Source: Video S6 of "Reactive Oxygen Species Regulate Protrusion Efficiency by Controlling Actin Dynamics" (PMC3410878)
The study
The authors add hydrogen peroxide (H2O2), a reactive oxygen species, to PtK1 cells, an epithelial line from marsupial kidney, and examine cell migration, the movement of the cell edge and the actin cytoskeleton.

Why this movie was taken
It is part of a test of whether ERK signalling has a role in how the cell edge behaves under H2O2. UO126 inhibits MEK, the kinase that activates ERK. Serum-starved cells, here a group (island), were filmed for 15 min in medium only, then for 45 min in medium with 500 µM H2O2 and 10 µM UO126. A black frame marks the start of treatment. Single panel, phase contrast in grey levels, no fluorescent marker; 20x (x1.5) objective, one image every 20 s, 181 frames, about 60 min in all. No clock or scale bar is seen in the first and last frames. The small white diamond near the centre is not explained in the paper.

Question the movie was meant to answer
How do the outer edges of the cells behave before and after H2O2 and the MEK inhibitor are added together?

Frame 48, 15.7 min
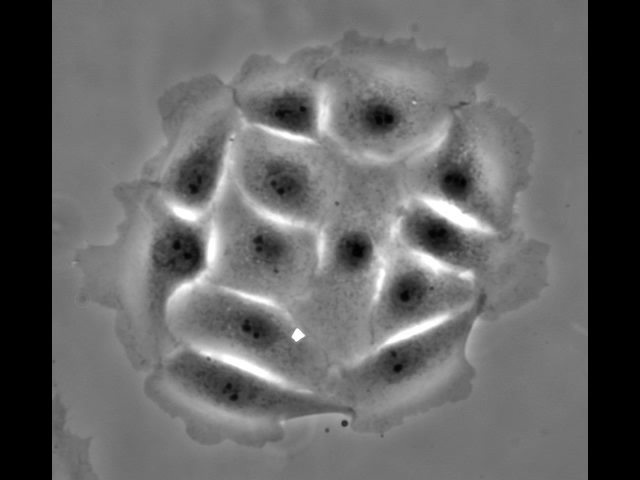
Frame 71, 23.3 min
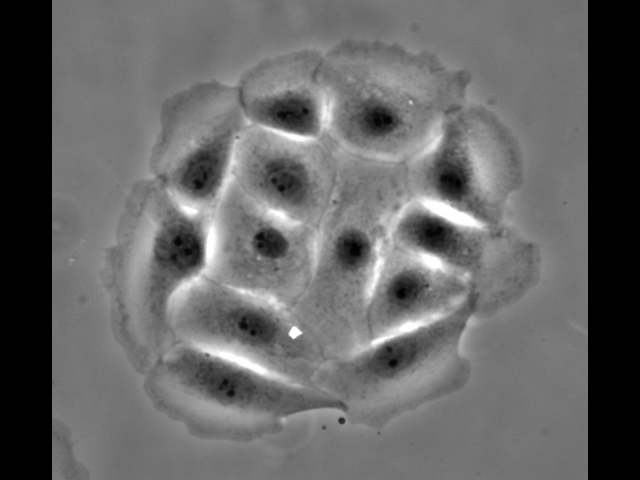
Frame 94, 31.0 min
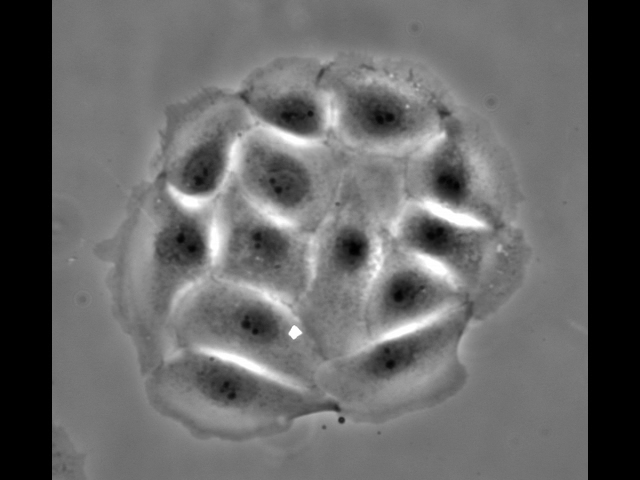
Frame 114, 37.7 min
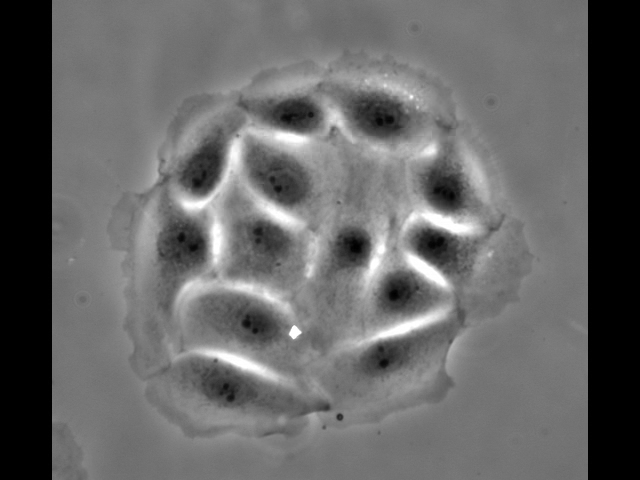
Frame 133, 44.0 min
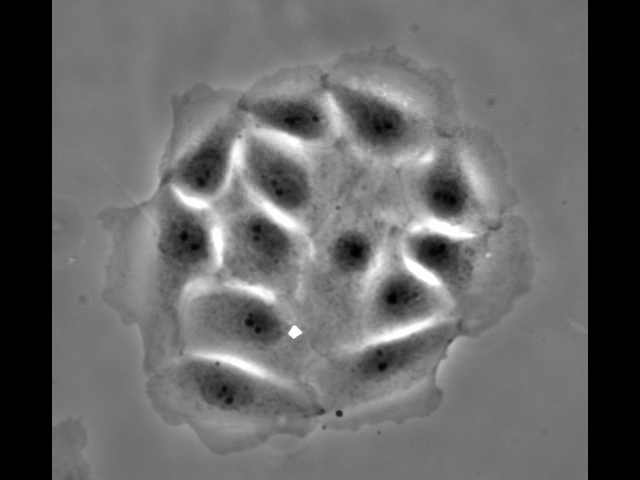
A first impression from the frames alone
Cell bodies turn clockwise while outer rim contacts stay nearly fixed, so the rotation looks like internal slip or shear. Seen: between 15.7 and 58-60 min the thick-body border between the small rim cell and the top cell moves clockwise and bends, while their outer contact hardly moves. On the right flank, the right-flank nucleus moves down along the rim, but its outer contact with the right-hand cell stays put or moves slightly the other way. The halo between these two bodies therefore changes from sloping down toward the rim to sloping up, which is opposite to the island's overall turn. The halo between the two left inner cells steepens clockwise by more than the roughly 6 degrees measured from nuclei. A rigidly rotating island could not do this. Inference: rim contacts may be pinned by strong adhesions while bodies and nuclei are carried past them, so tilted borders would store the shear. This adds mechanical structure to the rotation in the notes.

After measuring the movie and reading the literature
Most rim contacts move along with cell bodies
In one small island of kidney cells that turned by a few degrees, one of eight outer contacts stayed clearly behind the cell bodies, but on average the outer contacts did not measurably lag, so the tilting borders look more like local reshaping of cells than bodies slipping past a pinned rim.

Two tests decide the claim that bodies slip past a pinned rim. The first, whether outer contacts lag behind nuclei, did not support it. The second, whether adhesions hold the rim, cannot be run on phase contrast.

After removing a stage jump with a substrate speck, I picked all eight outer contacts and located rim nuclei by hand and automatically. From frame 48 to 181 nuclei lead contacts by 1.9 degrees on average (-2.2 to 6.6; median 0.6): 3 of 8 contacts lag by over 3 degrees, 2 of 8 lead, 3 of 8 keep pace. Hand-picked nuclei give 2 of 8 lagging. The interval is wide, so a modest mean lag in this one island is not excluded, and the contacts' own fitted rotation, 4.4 degrees (-0.5 to 8.9), is not clearly above zero. Yet all 8 contacts move at least 11 px, and the small-rim/top contact, said to be almost fixed, moves 17 px with its nuclei.

The reader's local pictures are mostly right. The right-flank/right-hand contact stays behind by 16.5 degrees, the halo between those bodies swings from +29 to -10 degrees, and the left inner halo steepens from 25 to 45.

What is seen there fits two cells re-sharing the rim. The right-flank cell's frontage falls from 133 to 80 px while the right-hand cell's rises from 59 to 105 px, the latter at the same rate before treatment. The right-hand cell becomes a wedge, its two borders tilting in opposite senses. One sense of shear would not do this. The cause is untested.

Against this reading: the right-flank cell's loss is mainly after treatment; the halo in question tilted slightly the other way before it; and its 39 degrees exceeds every fitted tilt in the other movies, where the largest is 24. A treatment effect is therefore not excluded.

For it: in medium alone 3 of 7 borders tilt by 18 degrees or more; 4 of 10 borders in S1-S3 tilt by at least 15, at least one in each movie, including the water control without resolved rotation. In S3, 1 of 5 contacts lags and 2 lead; in S1, 3 of 5 are mismatched, on rough picks. Single contacts moving differently from nearby nuclei is thus not peculiar to this movie.

The paper's passages and Figs 1, 6, S2 and S3 do not report this. The nearest paper opened, PMC9943890, already describes turning of free epithelial colonies. What is left is a description of one island. Interest is low.

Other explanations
1. Rim pinned by strong adhesions, bodies carried past (about 10%). For: 3 of 8 contacts lag, D by 16.5 deg; borders B and D tilt as predicted. Against: 2 of 8 lead, mean lag 1.9 deg with an interval spanning zero, all 8 contacts move at least 11 px. The needed test, adhesion and traction imaging, cannot be run here.
2. A single local uncoupling at D (about 10%). For: large and steady. Against: it equally follows from the right-hand cell widening; S3 also has one still contact (2 px) beside moving nuclei.
3. H2O2 plus UO126 alters junctions (about 10%). For: C-D narrowing and the D tilt follow treatment. Against: D-E widening and other tilts start earlier, and tilts occur in the water control; one island.
4. Pure rigid rotation (under 5%). Against: nuclear angles from -9.4 to +15.6 deg, frontage changes.
5. Artefact. The stage jump is real but is a translation and is removed; the focus change near frame 48 and halo merging add error but do not give 39 deg.

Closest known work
Nearest: PMC9943890 (opened, passages): freely spreading T84 colonies rotate either way, outer and core cells together, like a disc. Same: spontaneous turning of an unconfined round epithelial island. Differs: larger colonies, sustained rotation; the passages read do not follow border tilt or outer contacts. Left as new: only a description of how contacts and borders of one PtK1 island move over 45 min.
PMC4686989 (opened, passages): simulated confined sheets pass from rigid rotation to shear with cells sliding past each other. Differs: model, no pinned rim.
PMC5516087 (opened, passages): vertex model, tilted borders and neighbour exchange drive Drosophila genitalia rotation. Differs: chiral tension, closed tissue.
PMC4682055 and PMC8887740: seen in the search listing only, not opened.

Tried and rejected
Registration on background patches failed. Template tracking of nuclei drifted, replaced by hand picks and then automatic centroids, which agree on the mean but put the count of lagging contacts at 2 (hand) or 3 (automatic) of 8. Removing the island's mean translation changed little (mean lag 1.4 deg, but then 3 of 8 lag). Halo fits failed when halos merged (right-hand/inner after frame 147, lower-right at 181, S3 lower border at 48). Border fits for S1-S3 cover ten borders chosen by eye, partly because they looked changed, so 4 of 10 is not a prevalence. S1 and S3 contacts are single hand picks; the 26 deg mismatch in S1 may be a mis-pick. The earlier statement that 7 of 8 contacts show no lag was too strong and is withdrawn.

